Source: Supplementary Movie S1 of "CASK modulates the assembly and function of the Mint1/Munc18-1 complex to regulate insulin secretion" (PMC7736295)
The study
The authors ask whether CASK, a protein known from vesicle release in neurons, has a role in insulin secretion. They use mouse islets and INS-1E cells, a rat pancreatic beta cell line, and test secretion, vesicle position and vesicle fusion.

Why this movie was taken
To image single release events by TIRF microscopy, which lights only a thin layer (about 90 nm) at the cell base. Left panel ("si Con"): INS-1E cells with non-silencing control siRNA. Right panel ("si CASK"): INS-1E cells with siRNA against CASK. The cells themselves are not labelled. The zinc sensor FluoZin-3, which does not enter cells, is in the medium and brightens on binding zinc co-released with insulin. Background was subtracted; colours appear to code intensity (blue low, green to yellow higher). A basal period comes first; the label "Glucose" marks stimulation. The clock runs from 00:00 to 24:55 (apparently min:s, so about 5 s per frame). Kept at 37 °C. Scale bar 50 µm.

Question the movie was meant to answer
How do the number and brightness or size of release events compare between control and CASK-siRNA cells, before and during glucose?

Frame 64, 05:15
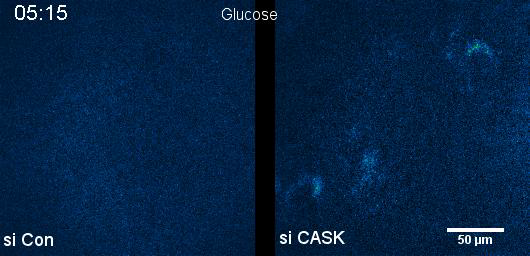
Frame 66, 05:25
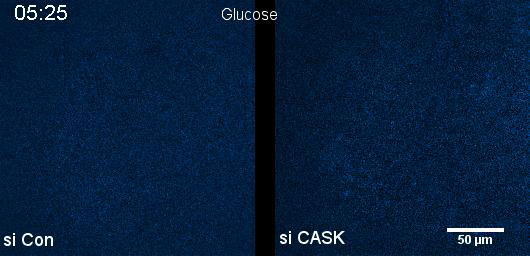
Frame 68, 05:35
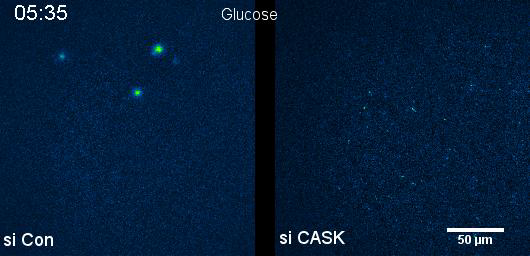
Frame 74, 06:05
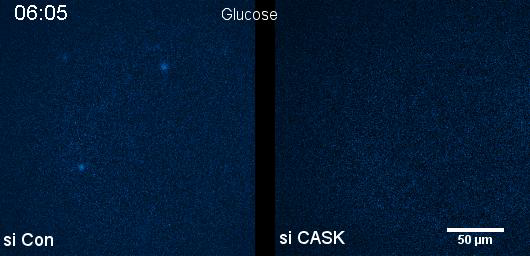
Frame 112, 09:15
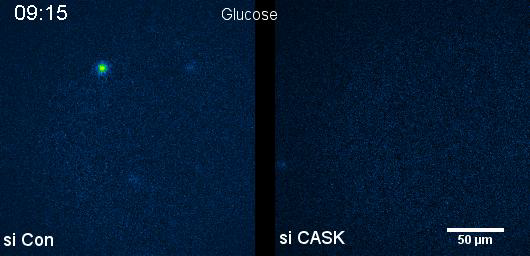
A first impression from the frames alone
The early glucose-evoked surge is lost without CASK, not merely delayed. Seen: control cells give about 100 FluoZin-3 spots from 05:40 to 07:40 and the CASK-depleted cells none. When the CASK-depleted cells start at 07:45-07:50, they go to about 16-19 spots per minute, the later control rate, and never show a delayed surge near 50 per minute. Inference: if calcium entry were only late but a full ready pool were waiting, the surge should appear later at similar size. Its absence suggests that the pool or route feeding the first phase is missing while the sustained route works. Known from other work: first-phase release in INS-1 cells draws mostly on newly arriving granules, so CASK could act in recruitment, priming or coupling to calcium channels. A calcium signal that rises slowly rather than just late could also flatten the surge.

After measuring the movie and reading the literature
CASK loss blunts the early insulin-release burst
In one movie, glucose set off 94 release events in the control field and none in the CASK-depleted field over the same two minutes, and the depleted field later reached only about 60% of the control peak, an early-phase loss the paper already plots over four fields.

Beta cells answer a glucose step with a short burst of insulin release and then a slower sustained phase. The reader proposed that without CASK the burst is lost, not merely postponed. The tests that would settle why (calcium imaging, replicate fields, KCl as first stimulus) cannot be run here; only one field per condition is available.

The main observation holds. From 05:40 to 07:40 there are 94 release events in the control field and none in the CASK-depleted field. The detector was not blind: 145 of 148 pasted CASK events were recovered there, noise was unchanged, and the first later events had normal width. A brief focus loss is not wholly excluded, because the CASK field alone shows streaks at glucose addition.

No control-sized surge follows. Counted from each field's onset, the first two minutes hold 88 control and 31 CASK events, a difference that survives allowance for clustering in a few cells.

The reader's claim of an immediate plateau fails. CASK release climbs to 27 per minute, four to six minutes after onset, then falls to near 13. Yet this need not be a delayed surge: control release is equally raised at that clock time, 78 against 79 events, so the CASK field may simply join the control's falling curve. Later frequencies match at a permissive threshold and lean lower for CASK at strict ones, where its dimmer events are missed.

The cause is inferred. Fewer membrane-near granules, reduced KCl-evoked release and less membrane Munc18-1, all from the paper, favour a docking or priming defect. Slow calcium entry, uneven glucose arrival or fewer responding cells remain open; early events came from 19 tiles against 43. The reader's logic also assumes synchronous cells, which my alignment test could not check. KCl still raises CASK events, so the pool is not absent.

The source paper already contains the result. Its text places the largest effect in the first phase, and Fig. 1f iii averages four fields: a control peak near 36 per minute, CASK near 17, later overlap. That mean rises within two minutes, so the long silence is probably peculiar to this field. Sec5 depletion gives a comparable early loss in INS-1 cells.

Verdict: a real but overstated reading of a result the authors already plot. What is left is an unreplicated timing detail.

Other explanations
1. Slow or uneven arrival of glucose, or a slow calcium rise, in this field (about 30% as a major contributor here). For: 2-minute delay, slow climb, disturbance at addition in the CASK panel only; wide CASK SEM band at 2-3 min, about 7-26/min (by eye). Against: the 4-field mean has no such delay, yet its peak is about half. Untested: calcium.
2. Asynchronous cells each with a normal burst (10-15%). Tiles aligned to their first event: CASK 16 in the next minute v 12.3±3.4 shuffled; control 30 v 28.0±4.2. Neither shows a clear burst, so the test has no power.
3. Fewer responding or healthy cells. First 2 min: 19 CASK v 43 control tiles; all glucose: 67 v 107 at threshold 12. Open, because cells are unlabelled; matching later counts argue against it only partly, as late CASK events come from fewer sites.
4. Focus or TIRF loss after addition (5-10%). Against: equal noise, normal first-spot width, injected spots recovered. Not excluded: no fixed landmark, and injection does not test optics.
5. Events too dim to detect (below 10% for the silence). Only 3 detections at threshold 8, no more than noise.

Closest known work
Nearest: PMC7736295 (source, opened): same movie; reports and plots the blunted early peak and equal later frequency. Left as new: only the 2-minute silence and the onset-aligned comparison, both from one field.
PMC3699660 (passages opened): Sec5 knockdown in INS-1 832/13 cells cut newcomer fusion by 86% in first phase and 67% in second, predocked fusion unchanged under glucose. Same: early loss after depleting a trafficking protein. Differs: protein, a reporter that classes granules, second phase also falls. It supports the reader's statement that newcomers dominate first-phase release in INS-1.
PMC13452794 (passages opened): Munc18-1 knockout in insulin-secreting cells loses priming and exocytosis with docking intact. Same pathway; differs in docking, which the CASK EM says is reduced.
PMC4743851 (abstract in search only): assigns first phase to predocked granules via syntaxin-1A, a competing view.

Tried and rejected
A small-kernel detector was swamped by noise. A second counted the 'Glucose' text border in control as basal events; those sites were removed. CASK detections in frames 60-68 were rejected as addition artefacts. Detection failure as cause of the silence: rejected, 145/148 injected events recovered. Clustering in a few cells as cause of the onset-aligned difference: rejected by tile bootstrap and by dropping the busiest tiles. My own reading of the CASK rise as a delayed small surge: withdrawn, because control is equally raised at that clock time. Tile alignment for hidden cell-level bursts: no power. Searches for CASK and first-phase release found no other report.

